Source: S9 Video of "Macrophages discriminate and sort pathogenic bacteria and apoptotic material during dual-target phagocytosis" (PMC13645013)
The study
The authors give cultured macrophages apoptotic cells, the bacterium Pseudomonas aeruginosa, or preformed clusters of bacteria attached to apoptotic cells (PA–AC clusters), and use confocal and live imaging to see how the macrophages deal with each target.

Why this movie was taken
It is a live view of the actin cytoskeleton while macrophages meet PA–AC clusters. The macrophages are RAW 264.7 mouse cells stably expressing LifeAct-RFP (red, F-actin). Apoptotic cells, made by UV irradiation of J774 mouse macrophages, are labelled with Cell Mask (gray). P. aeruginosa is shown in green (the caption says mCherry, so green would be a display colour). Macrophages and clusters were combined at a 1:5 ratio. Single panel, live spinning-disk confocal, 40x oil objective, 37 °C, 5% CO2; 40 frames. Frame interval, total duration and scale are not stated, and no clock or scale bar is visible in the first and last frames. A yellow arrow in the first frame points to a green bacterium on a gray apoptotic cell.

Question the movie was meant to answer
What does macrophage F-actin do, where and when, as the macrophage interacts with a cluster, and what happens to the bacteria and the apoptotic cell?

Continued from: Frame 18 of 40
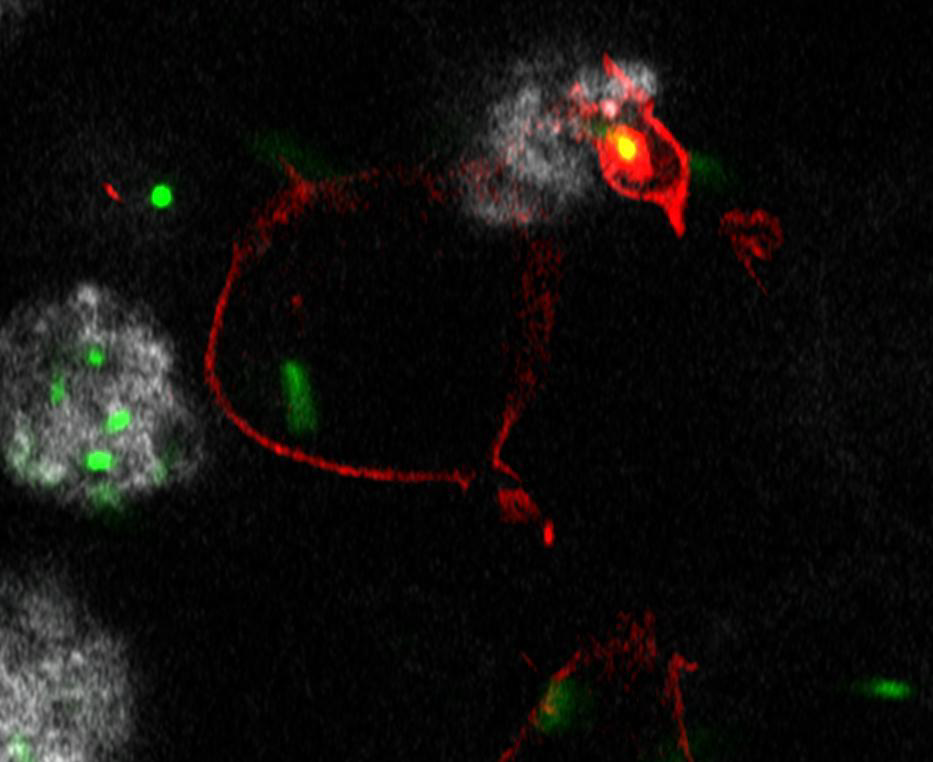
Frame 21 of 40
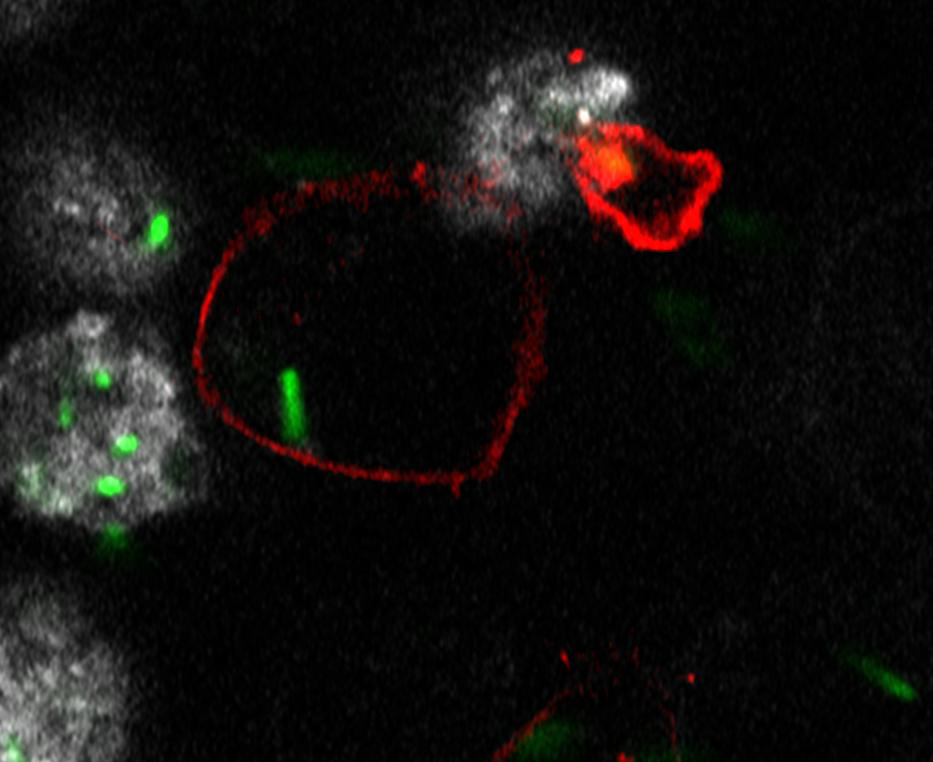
The macrophage is pouring F-actin into the pocket at the arrowed bacterium, and the pocket is growing away from the apoptotic cell. Its outer wall first thickens and crumples into dense folds, then opens into a wider chamber with a thick, apparently continuous rim. This fits Arp2/3-driven ruffling that fans outward from the bacterium, probably taking in fluid alongside it, and strengthens the loose-pocket reading.

The bacterium stays at the inner end in a dense actin sheath, still foreshortened to about half its flat length, but its own signal finally dims. It may be moving down toward the cell body or simply turning out of focus; with the sheath still present, completed uptake is not shown. The faint band toward the central cortex becomes patchy.

The apoptotic cell remains largely unwrapped. The arm along its lobe thins to a spot, while Cell Mask sharpens again, supporting tilt or focus for the earlier dimming. A small Cell Mask-bright spot at the pocket's edge might be a pinched fragment.

Elsewhere, the rimmed fold disappears and the central macrophage loses its facing process, leaving a smoother cortex. Its internal rod remains uncoated.

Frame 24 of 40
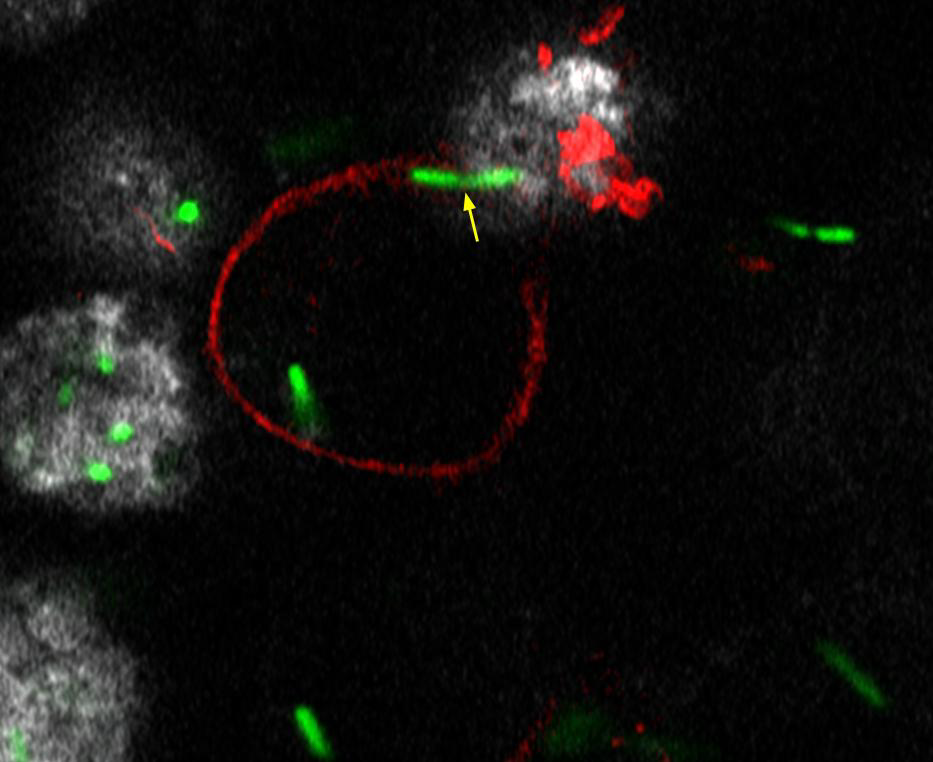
The macrophage's actin and the arrowed bacterium are parting. The rod swings back toward the plane and emerges from the sheath at the pocket's inner end, one tip still touching it, then lies at full length across the overlap of apoptotic cell and central macrophage cortex, and finally slides a little further along the cortex, with only diffuse LifeAct near it. It shows two halves end to end, probably a dividing pair. Its length and two-part form match the arrowed bacterium before the actin arrived, so a different bacterium coming into focus is unlikely.

Shedding actin while moving toward the cell fits a closed phagosome being drawn inward. In RAW cells taking up IgG-coated beads, actin gathers into a cap after enclosure and probably pushes the phagosome inward (PMC13142426, preprint); the dense actin behind the rod's trailing tip could act similarly. The bacterium still straddles the cortical line, however, and could instead have slipped out of the pocket, so uptake remains unproven.

The emptied pocket persists briefly, then collapses into a dense actin clump with small folds. No sealed vesicle is left behind, which weakens the fluid-uptake reading. The clump partly surrounds a little Cell Mask material, perhaps a nibble of the apoptotic cell, or mere overlap; most of that cell stays outside, unwrapped. A thin actin strand lies on a further, defocused apoptotic cell next to the second one, with no visible link to a macrophage.

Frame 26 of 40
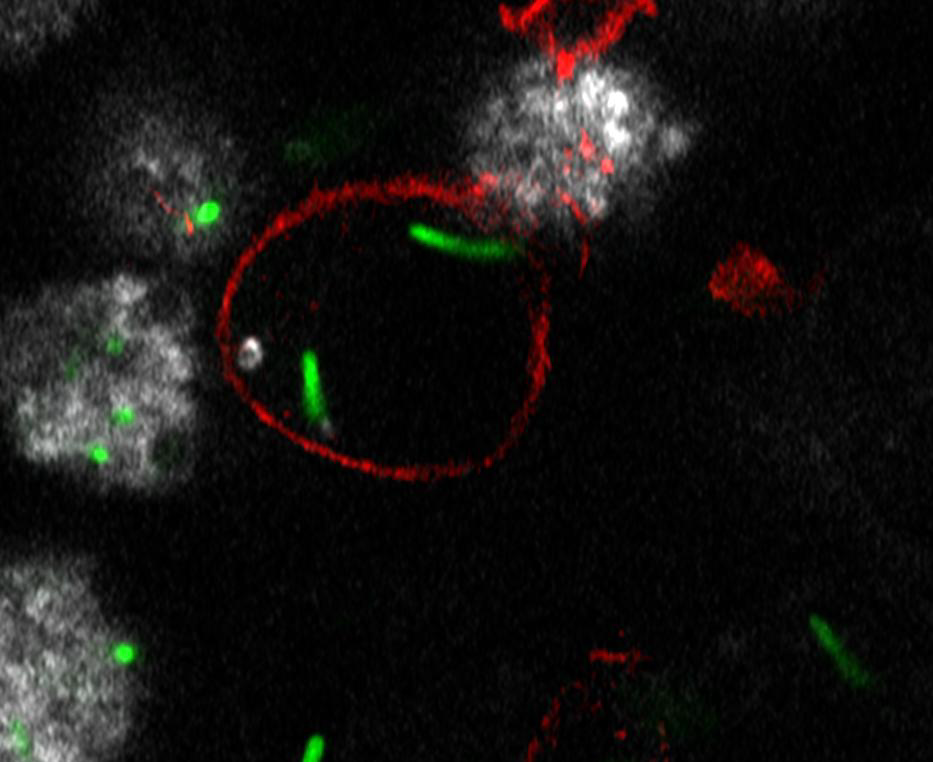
The central macrophage now appears to have taken in the arrowed bacterium and left the apoptotic cell outside. The rod moves off the cortical line into the cell, and by the end a thickened F-actin band lies between most of it and the apoptotic cell. This favours uptake over slipping out of the pocket. It carries no actin coat, as expected after a phagosome closes and sheds F-actin, and myosin or microtubule motors may draw it inward. Its dimmer end still lies near diffuse cortex, and one plane cannot prove that the compartment is sealed.

The actin clump breaks into spots and a thin strand, leaving its Cell Mask material on the apoptotic cell, which weakens the nibble reading. A small Cell Mask ring comes into view inside the opposite cortex, probably an apoptotic fragment ingested earlier, since it is far from this contact.

Beyond the apoptotic cell, a dense actin fold opens and touches it without wrapping it. Another protrusion swells near a free bacterium, which leaves the plane uncaptured.

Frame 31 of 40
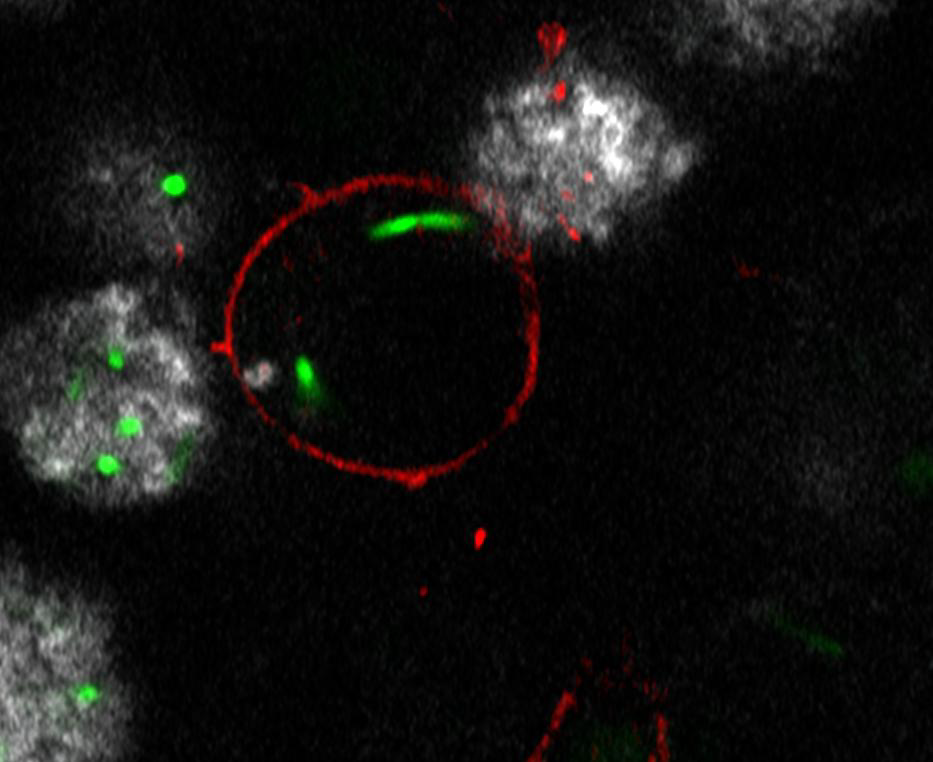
The central macrophage is keeping the arrowed bacterium and leaving its apoptotic carrier outside, which strengthens the case for selective uptake. The rod's formerly dim end sharpens inside the cortex, then the whole rod pivots to lie beneath it and shifts slightly away from the apoptotic cell. The two halves move as a unit with a flexible joint, supporting a dividing pair. No F-actin coat returns and no Cell Mask travels with them, consistent with a phagosome that has shed its actin and carries little apoptotic material, although its membrane is unlabelled. Pivoting could reflect phagosome transport or movement within a roomy compartment.

A brief ruffle rises from the cortex above the bacterium and subsides, while diffuse LifeAct persists at the apoptotic contact without a cup. Beyond that contact, the other actin fold rounds into a loop touching the apoptotic cell, then breaks down to remnants. The isolated ruffle also opens and collapses. Both target contact and free-standing ruffling thus remain transient here, without engulfing the apoptotic cell.

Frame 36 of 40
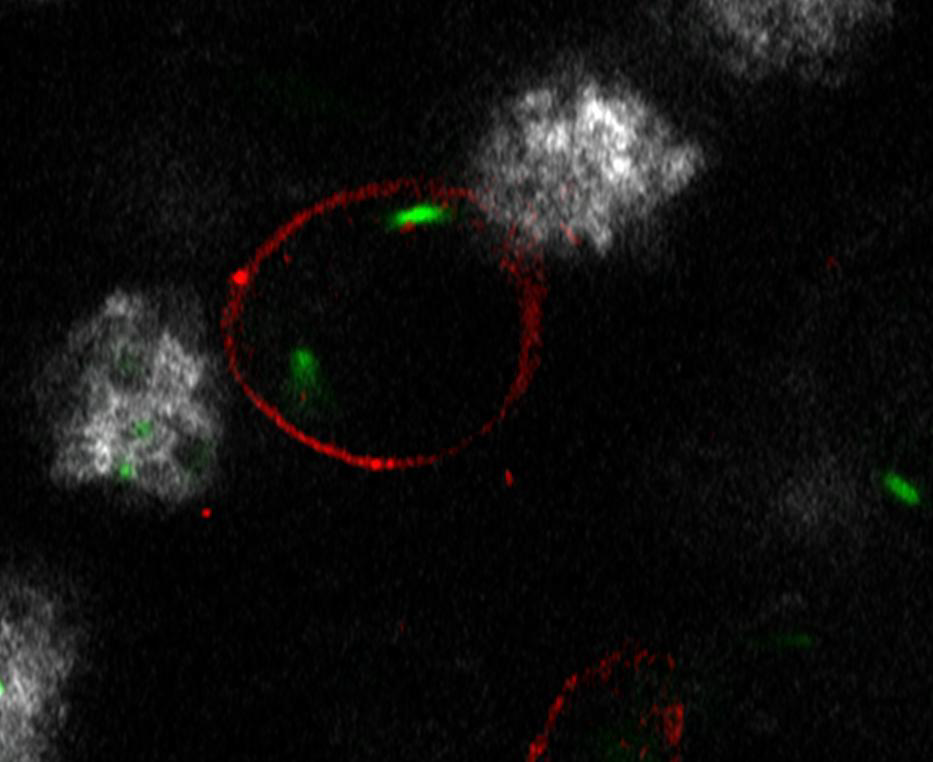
The central macrophage is holding the arrowed bacterium just under its cortex without rebuilding actin around it, while the apoptotic carrier stays outside and unwrapped. The rod pair tilts, foreshortens to a short spot, lengthens again and shortens once more, yet stays in the same small region. It is probably rocking through the optical plane inside a loose compartment, moved by its own motility, phagosome transport or passive jostling. A small LifeAct spot beneath it at the end is too slight to call a new coat. No Cell Mask travels with the rod, so selective uptake still fits best.

At the carrier, LifeAct remains diffuse, and the actin loop beyond it has gone. On the opposite side, the macrophage's spike thickens into a tuft that touches the second, bacteria-bearing apoptotic cell, then shrinks to dense cortical nodes. This again looks like brief probing. The internal Cell Mask ring fades, more likely leaving focus than being digested this quickly. The neighbour rebuilds its fragmented ruffle into an arch, so its actin machinery remains active.

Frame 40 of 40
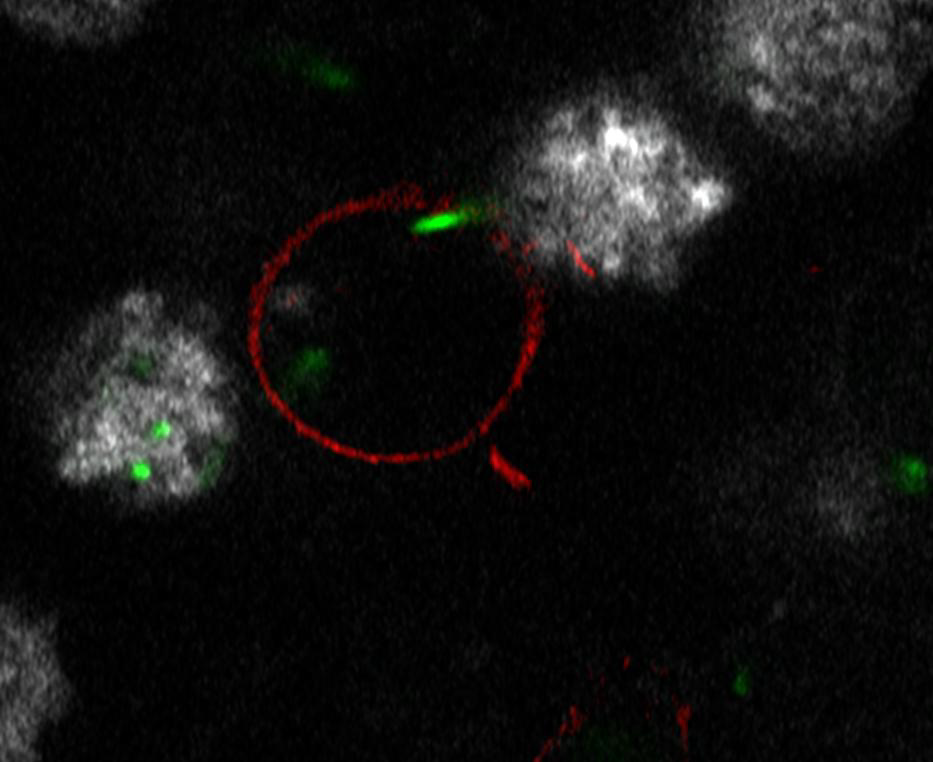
The central macrophage ends with the arrowed bacterium largely inside its outline and the apoptotic carrier outside, but the rod's latest movement makes sealed uptake less certain. The pair swings out of line with the cortex: its sharp half stays inside, while its dim half crosses the diffuse LifeAct zone and reaches almost to the apoptotic cell. That half may occupy a phagosome at a level where the cell is wider, or it may still protrude through an open pocket. No dense F-actin returns around it, so renewed engulfment is not evident, and selective uptake is probable, not proven.

The apoptotic cell remains unwrapped; only a thin F-actin process at its edge persists and finally lengthens. Inside the opposite cortex, Cell Mask material reappears, supporting loss of focus over digestion earlier. The dense cortical nodes fade, a target-free spike comes and goes on the far flank, and the neighbour's arch breaks into spikes and fragments. Actin turnover thus continues without committing to the whole cluster.

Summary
Macrophages remodel F-actin continuously and recruit it to targets when surface receptors engage; in phagocytosis generally, Arp2/3-built cups disassemble as phagosomes close. Times are frame numbers, because no clock is given.

In frames 1–12 the central RAW cell touched the apoptotic cell with only diffuse LifeAct, let the contact lapse around frames 9–10, and spent its dense actin on ruffles and probing processes away from the cluster. A LifeAct patch appeared at the dim end of the arrowed bacterium, faint at frame 12 and distinct by frame 14, and became a dense collar by frame 16. It widened into a loose pocket over frames 18–21, with the bacterium sheathed at its inner end and foreshortened to about half its length. A faint LifeAct band joined the pocket to the central cell's cortex at frames 17–18. A second bacterium left the cluster's edge around frame 16 and stayed free of actin. At frames 22–24 the arrowed rod, probably a dividing pair, came out of the sheath to lie along the central macrophage's cortex, and the emptied pocket collapsed into a clump. The rod moved inside the outline by frames 25–26 and stayed near the cortex without an actin coat. At frame 40 its dim half still reached toward the apoptotic cell, which remained outside and unwrapped.

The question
The movie answers this partly. It shows clearly that dense F-actin assembled locally and transiently on the bacterium, not around the whole cluster (frames 15–21, best at 16), and that the apoptotic cell was never engulfed while in view. Its Cell Mask area in this plane halved by frame 19 but recovered to about 80% by the end, so tilt or focus explains the dip better than a bite. The bacterium then left its carrier and moved into the macrophage's outline without an actin coat (frames 24–31), so selective uptake is the best reading. The rod was the same length before and after the actin episode and left the sheath with one tip touching it, so it is very probably the same bacterium throughout.

Sealed uptake is not proven. Only one optical plane is shown, no marker reports the phagosome membrane, and the link from pocket to central cortex was faint and brief, so another macrophage could have contributed. Frame 40 keeps an open pocket possible.

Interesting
1. The pocket was much larger than the bacterium and grew away from the apoptotic cell (frames 18–21). Uptake may use macropinocytosis-like ruffling more than a tight zipper. Confidence is moderate to low, as no sealed fluid vesicle was seen. A companion movie of the same study, with a membrane-labelled macrophage, also shows a bright membrane ring around a bacterium on a cluster with hollow folds beside it, so the pattern may recur. Fluid-phase dextran and volumetric imaging, with PI3K or Arp2/3 inhibition, would test this.

2. The macrophage repeatedly touched apoptotic cells without building a cup. This contrasts with epithelial cells, which take in *P. aeruginosa* together with the apoptotic cell by efferocytosis (PMC5158079). Target size, weak "eat-me" signalling or competition from the bacterium could explain it. The absence of a visible cup is fairly certain, the cause is not. Annexin V staining, apoptotic cells without bacteria, and bead-bearing or smaller apoptotic targets would separate these.

3. The central macrophage lost its large ruffles by frame 21, but its outline in this plane changed little until about frame 29 and then shrank by roughly a quarter by frame 40, becoming rounder. Because the shrinkage followed the bacterium's entry, the cell might be retracting after uptake, but drift in focus, phototoxicity or bacterial toxins could do the same. Confidence is low. Volume imaging at low light, macrophages without targets, and type III secretion mutants would be useful controls.

